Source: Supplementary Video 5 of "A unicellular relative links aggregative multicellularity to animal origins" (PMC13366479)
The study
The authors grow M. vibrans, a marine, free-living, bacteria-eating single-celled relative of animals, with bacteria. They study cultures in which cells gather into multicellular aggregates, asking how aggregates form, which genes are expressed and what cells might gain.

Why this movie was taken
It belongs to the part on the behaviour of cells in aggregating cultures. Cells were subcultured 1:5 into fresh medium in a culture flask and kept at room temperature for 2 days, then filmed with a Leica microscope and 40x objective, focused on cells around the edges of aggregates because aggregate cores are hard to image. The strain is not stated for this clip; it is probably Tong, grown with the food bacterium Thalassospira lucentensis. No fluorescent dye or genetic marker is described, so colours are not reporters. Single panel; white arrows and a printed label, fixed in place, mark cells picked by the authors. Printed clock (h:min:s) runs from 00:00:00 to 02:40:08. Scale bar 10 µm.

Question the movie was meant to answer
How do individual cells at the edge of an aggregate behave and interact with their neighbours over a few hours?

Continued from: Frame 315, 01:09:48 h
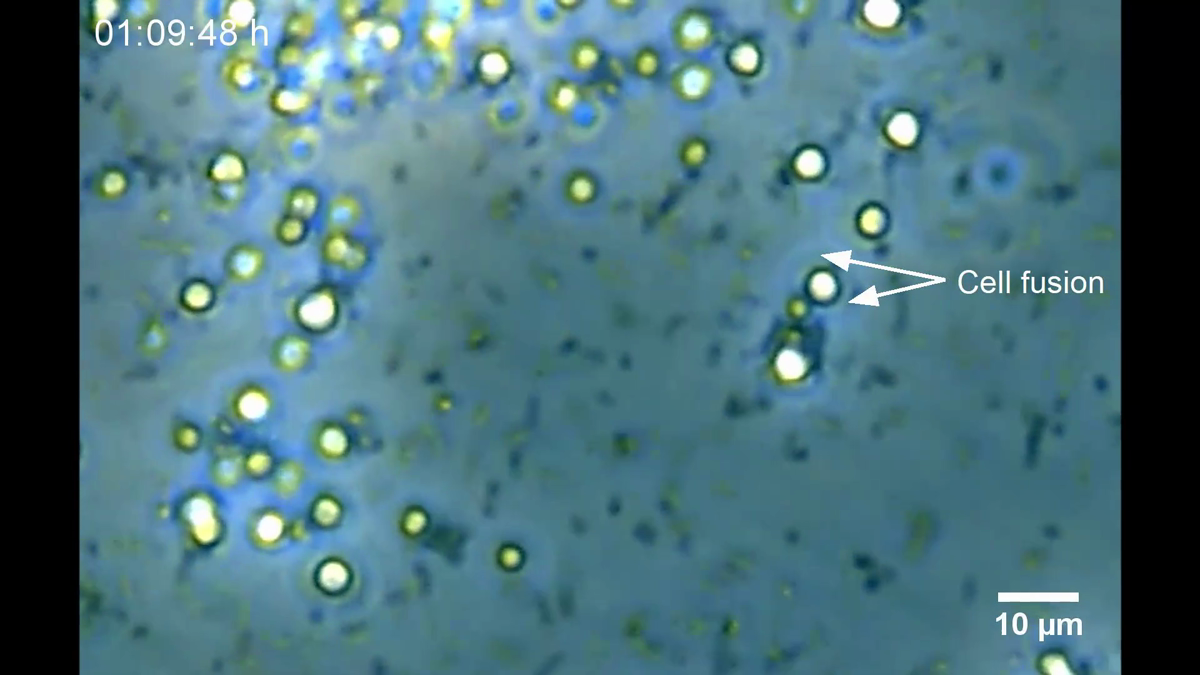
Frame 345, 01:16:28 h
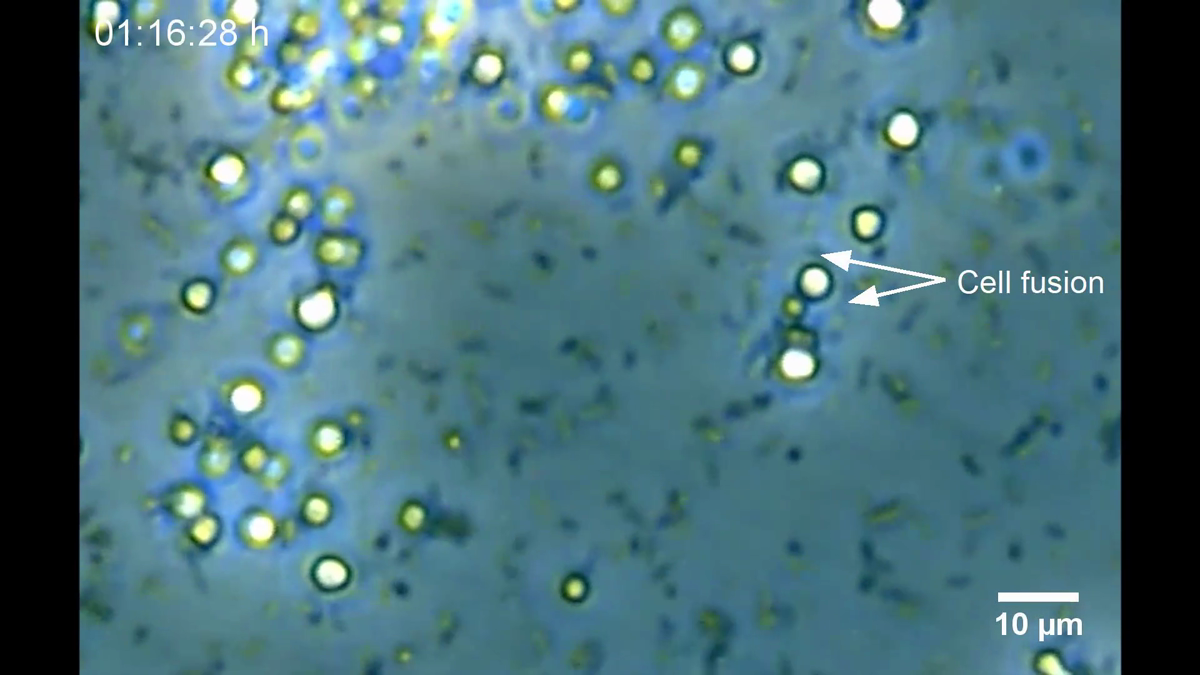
Edge cells are still making and breaking contacts, while the fused body stays joined. In the lower left fringe, a pair that had overlapped almost into one bright body separates by about 01:12 and ends as two cells with centres about 4 µm apart. That was contact or overlap in depth. The fused cell remains a single sphere, with its companion still about 4 µm away.

The solitary cell keeps leaving, travelling about 9 µm at roughly 1.3 µm/min. The clump-bearing cell hardly moves, so their gap grows to about 22 µm. The clump swings slightly around that cell yet stays attached, as tethered bacteria would, though no uptake is visible. Above the large cell below the companion, the rods thin out and the small dim body shows more clearly, standing off the cell with a fainter second body beside it; these could be held bacteria or small neighbours.

The left-fringe wanderer pauses for about three minutes, then turns toward the other wanderer, closing their gap from about 15 to 10 µm. Such pauses and turns fit individual motility, but local flow remains possible.

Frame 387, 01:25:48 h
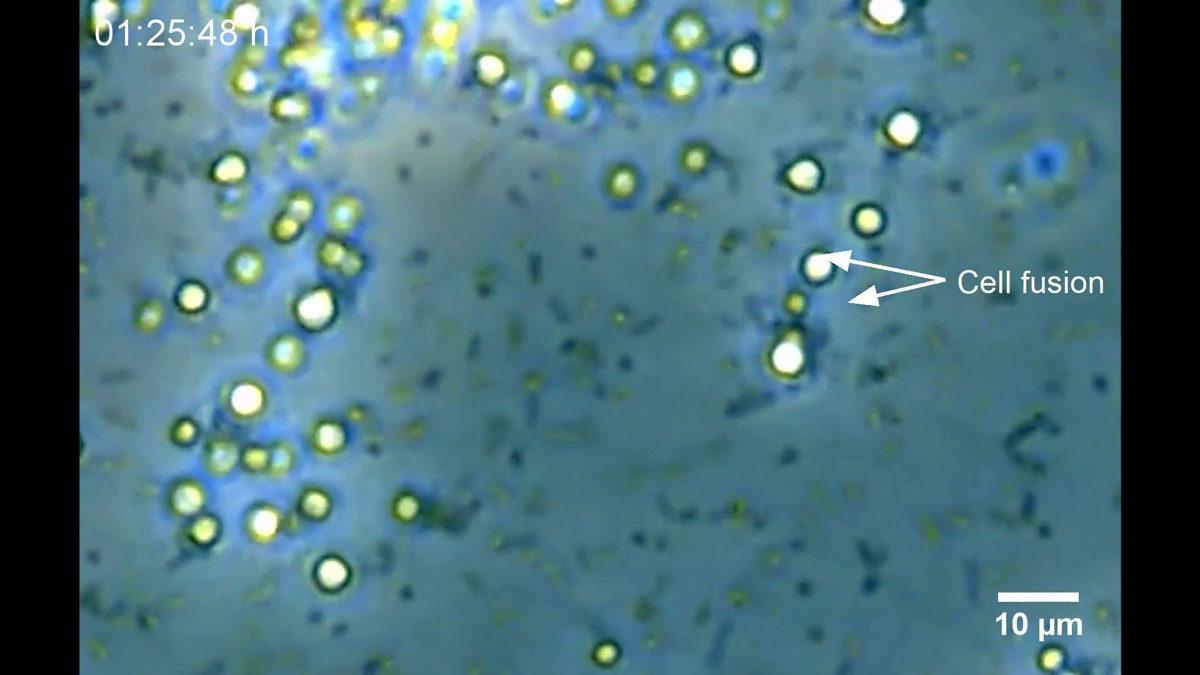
The large cell below the companion draws its small dim body back against its surface, which looks like adjustable holding more than eating. At first a narrow dark gap separates them; by about 01:21 the gap is gone and the body forms a tapering cap on the cell, its centre having moved from about 3.3 to 2.4 µm away. The body sat like this at about 00:54 and then stood off, so the approach is reversible; shortening microvilli could do it, though they are unresolved. It has not disappeared inside. Trapped bacteria, a small neighbouring cell or part of the large cell itself could all look like this.

The fused cell stays one sphere but moves about 2 µm away from its companion after about 01:20, widening their centres to about 5.5 µm, so their link is loose and merger has not left it immobile.

Elsewhere, an overlapping left-fringe pair parts into two cells. The wanderers' approach stalls about 9.5 µm apart, while the departing solitary cell continues away, another 9 µm at about 1 µm/min.

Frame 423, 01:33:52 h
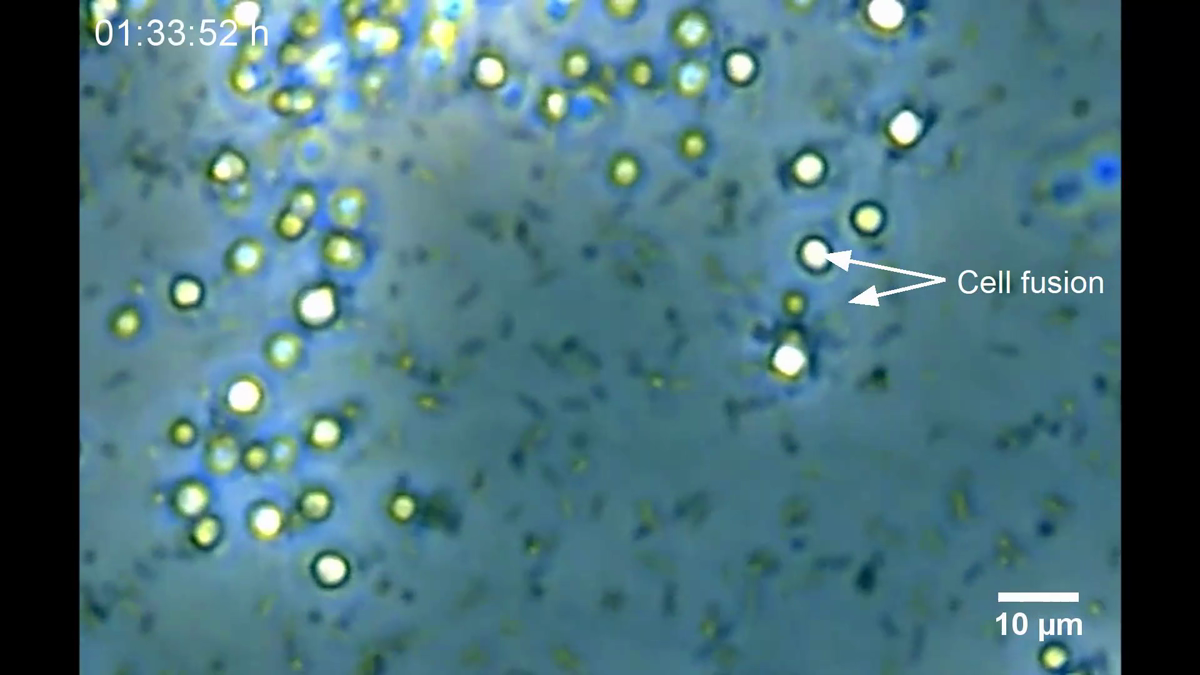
The fused cell keeps its single, compact form while loosening from its former companion. It stays near its old place until about 01:30, then steps away, widening their centres from about 5.4 to 6.7 µm. Almost 40 minutes without a cleft supports lasting fusion.

The large cell below keeps its attached body at its surface: the tapering cap persists with dark rods around it and no sign of uptake. The cell may simply be holding bacteria or a small neighbour.

The two wanderers shift together about 4–5 µm toward the crowded mass by 01:31, then largely swing back, staying roughly 8–9 µm apart. A shared microvillar tether could couple them, but local flow explains this parallel motion equally well.

In the left fringe, one close pair blends into nearly one broad body, still too brief to call fusion, while an outlying cell drifts away from its neighbour, from about 6 to 8 µm. The departing solitary cell leaves the field by about 01:31, so a stay of well over half an hour beside the fringe did not commit it to the community.

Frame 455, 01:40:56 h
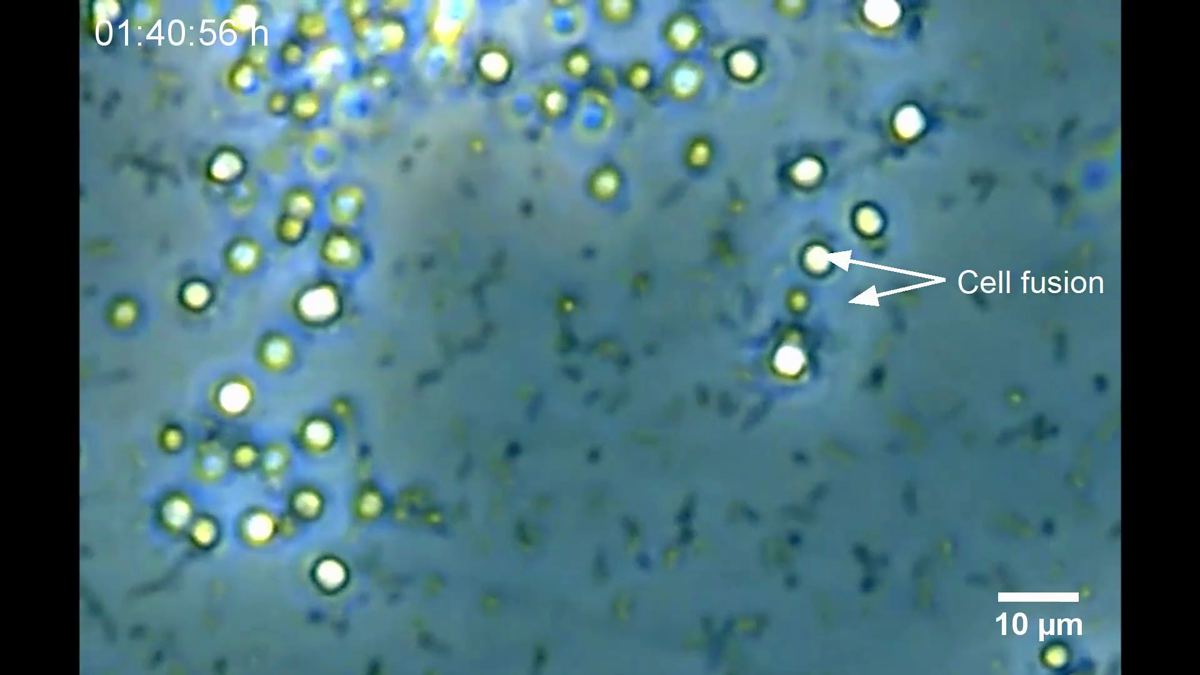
The edge is loosening and re-forming links: the fused cell and its companion draw closer again while the two wanderers part. The fused cell remains one compact sphere with no cleft, and the gap between its centre and the companion's narrows from about 6.7 to 5.7 µm, reversing part of their separation. Their association therefore seems elastic, perhaps held by unresolved microvilli, without leading to a second fusion.

The wanderers separate from about 9 to 12 µm, mostly after 01:36, as one moves back toward the left fringe. This weakens the suggestion of a shared tether, although a stretchable or broken one is possible.

The clump-bearing cell returns about 4 µm toward the fringe, accelerating near the end, while its dense clump loosens into scattered rods and specks. It may be losing bacteria rather than eating them. Several lower-fringe cells shift 1–2 µm in the same general direction while others stay put, fitting local mechanical coupling or flow near the surface. The large cell below the companion keeps its attached cap, so uptake remains unproven.

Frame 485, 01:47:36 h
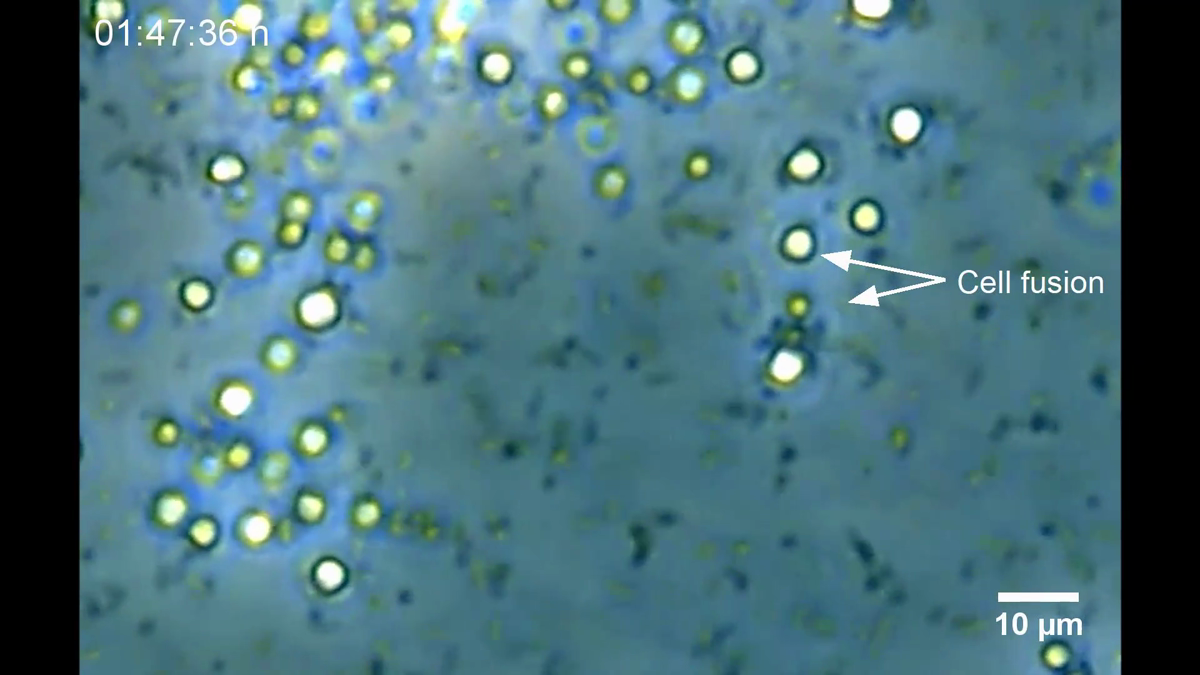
The edge keeps working as a loose mesh whose links stretch and break, while the fused cell holds together as one body. It stays a compact sphere without a cleft, over 50 minutes after the neck widened, and slides steadily away from its former companion after about 01:43. Their centres part from about 5.8 to 8 µm, so the earlier approach has more than reversed and any tether must be very stretchable.

In the left fringe, a broad body resolves by about 01:44 into two cells roughly 3.3 µm apart, again reversible contact or overlap rather than fusion.

The cap on the large cell below the companion dims and again looks like a separate small body among dark rods. This favours material loosely held at the surface over uptake, though a focus change could contribute.

The wanderers nearly stall, about 11 µm apart. A defocused cell beneath the crowded mass moves about 2 µm toward one of them, mostly before 01:44, then stops; this could be a brief microvillar pull or local flow.

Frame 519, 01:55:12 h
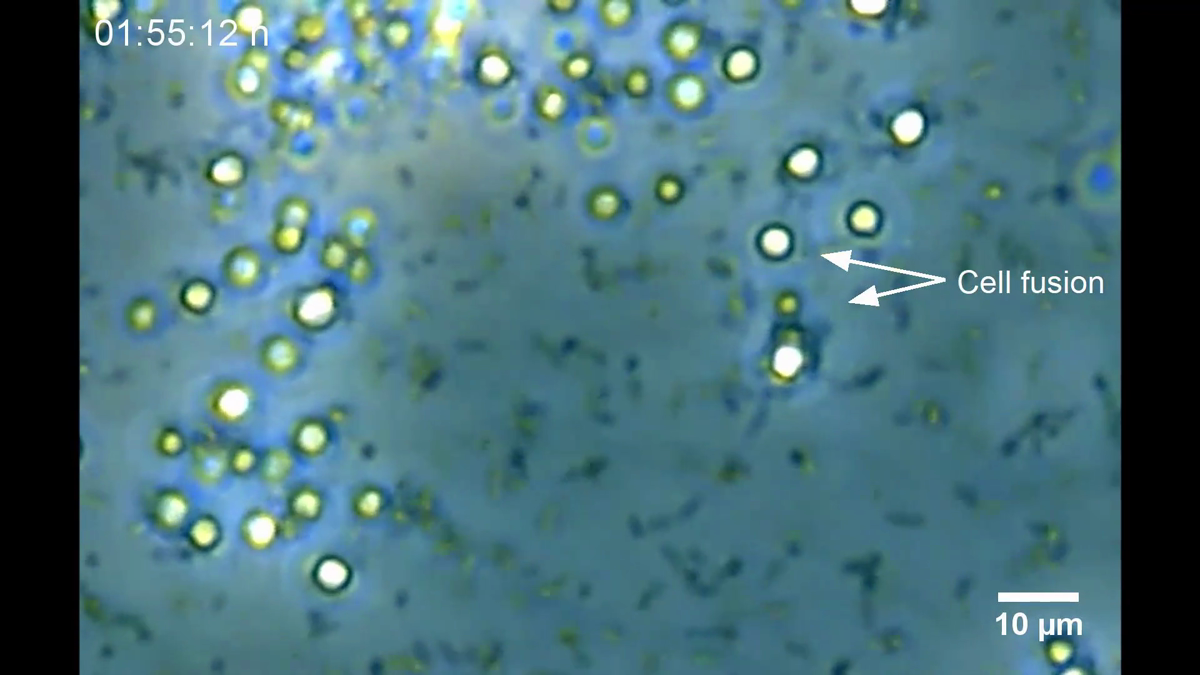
The fused cell migrates as one unit, which adds to the evidence for lasting fusion: still a compact, uncleft sphere over an hour after the neck widened, it moves about 2.8 µm toward the open gap at a steady 0.4 µm/min. The companion follows about half as far in the same direction, so their centres stay about 8 µm apart, while the cells above and beside the fused cell barely move. Stretchable microvillar links could pull the companion along, though both cells could simply be responding to local flow.

The large cell draws its attached body slightly closer again, from about 3.7 to 3 µm between centres, amid persistent dark rods. This favours adjustable surface holding, with no visible uptake.

The wanderers close from about 11 to 8 µm, mostly by about 01:50, then move together away from the crowded mass, reviving the possible tether. At the left fringe, the outlying cell returns about 2 µm toward its neighbour, mainly after 01:53, so its drift away was reversible too.

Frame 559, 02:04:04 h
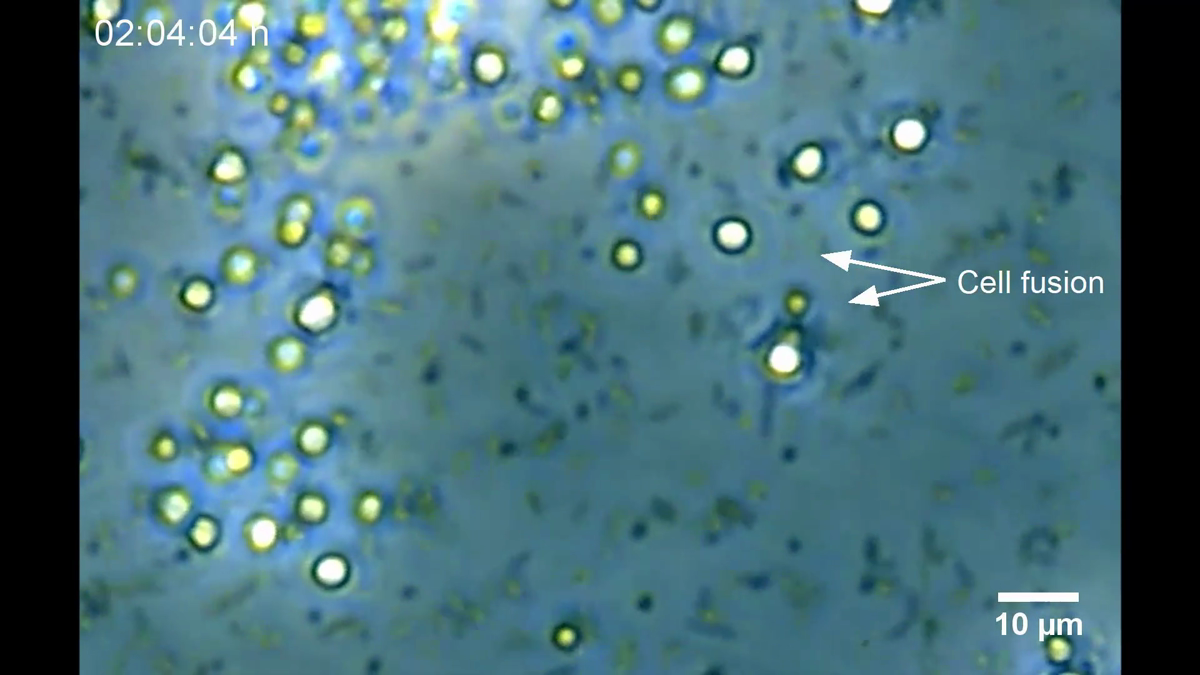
The fused cell leaves its former companion behind, speeding up as it goes, so any link between them is now weak or broken. Still an uncleft sphere, it travels about 5.5 µm into the open gap, at roughly 0.45 then 0.8 µm/min, while the companion shifts only 1 µm the other way. Their centres part from about 8 to 12 µm, which weakens the earlier idea that the fused cell was pulling it along. The companion stays about 7 µm from the large cell, whose cap persists without visible uptake.

The wanderers behave more like a tethered pair: the leading cell moves about 7 µm from the crowded mass, and their spacing shortens to about 6 µm, stretches to 8, then returns to 7. A defocused cell follows after 02:01, so flow remains possible.

In the left fringe, a small cell comes to overlap a defocused neighbour, probably at another height. Another small cell enters the field at about 2 µm/min, showing that edge membership stays open.

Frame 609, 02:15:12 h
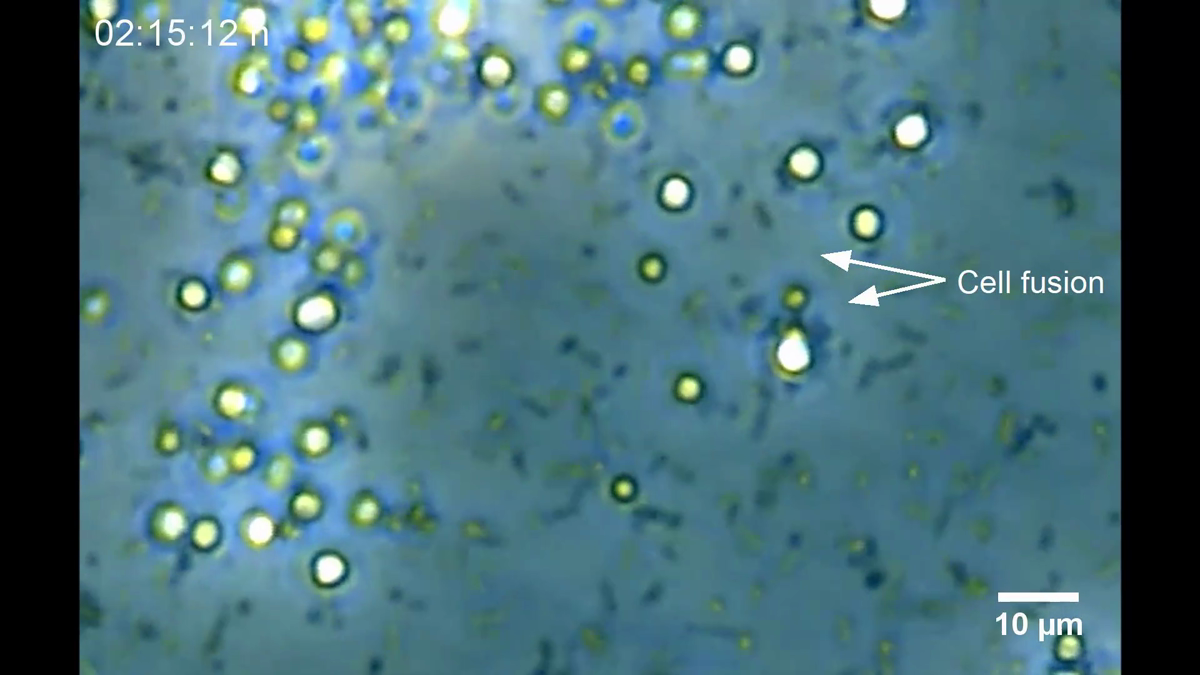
Loose edge cells are moving independently, and the large cell's attached body blends with its outline again. The fused cell, still an uncleft sphere, turns toward the crowded mass and travels about 9 µm at a steady 0.8 µm/min, ending about 20 µm from its former companion. The wanderers head the opposite way: the leader covers about 18 µm, comes within about 12 µm of the large cell by 02:13, then veers off. Its partner lags, so their spacing doubles from 7 to about 15 µm, which weakens the tethered-pair idea. Opposed paths so close together argue against one shared current.

On the large cell, the dim cap brightens and becomes continuous with the bright body, forming a smooth teardrop by about 02:13. It blended like this from about 00:33 to 00:52 and then reappeared, so closer holding or a change in depth is as likely as uptake or fusion with a small neighbour, and no rounding has followed.

The newcomer crosses about 20 µm of open space in bursts, briefly near 4 µm/min, suggesting active exploration without contact so far.

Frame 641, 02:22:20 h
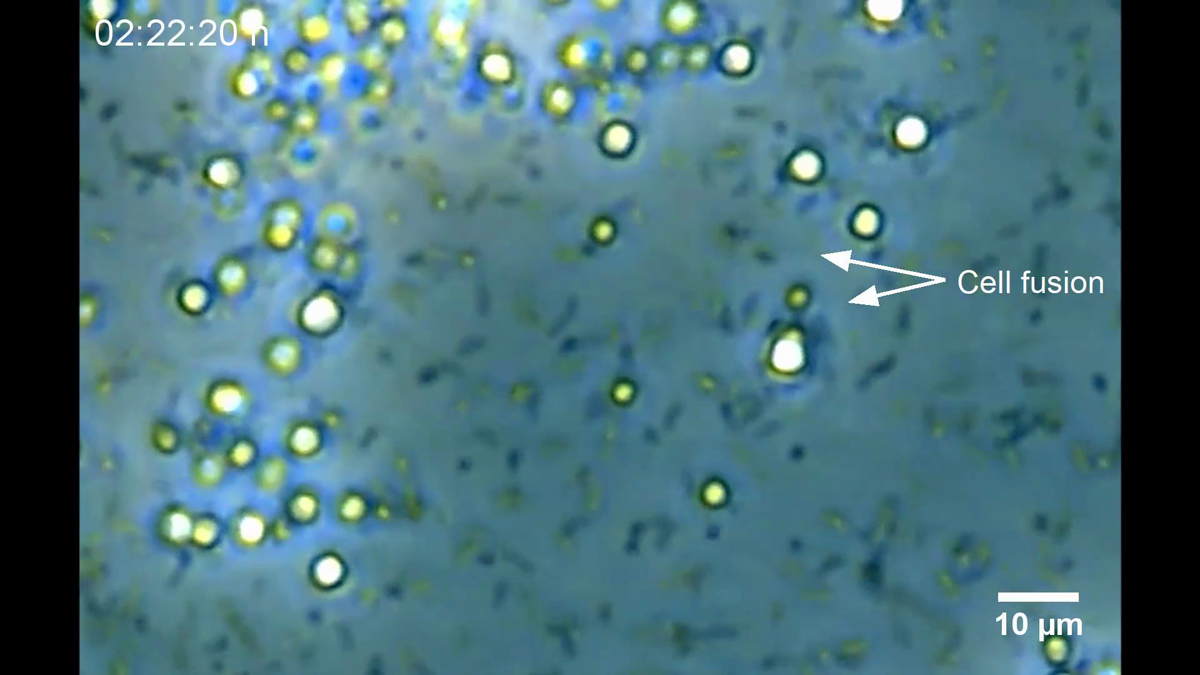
The loose cells now move on independent paths, and the fused cell returns to the community. Still a single uncleft body, it travels about 10 µm, speeding from roughly 1 to 1.5–2 µm/min, and reaches the outline of a defocused cell beneath the crowded mass. This could be reattachment, though overlap in depth would look alike. Merger has therefore left the cell mobile for at least 90 minutes.

The former partners separate from about 15 to 35 µm, which rules out any lasting tether between them. The trailing one moves about 8 µm toward the mass with a dark speck at its side, perhaps a snagged bacterium. The leader comes within about 11 µm of the large cell, then runs away at about 3 µm/min. The newcomer passes it in the opposite direction, pausing for nearly two minutes before a burst near 5 µm/min. Such opposed, stop-and-go paths favour active motility.

The large cell's cap remains distinguishable, so neither uptake nor fusion is complete.

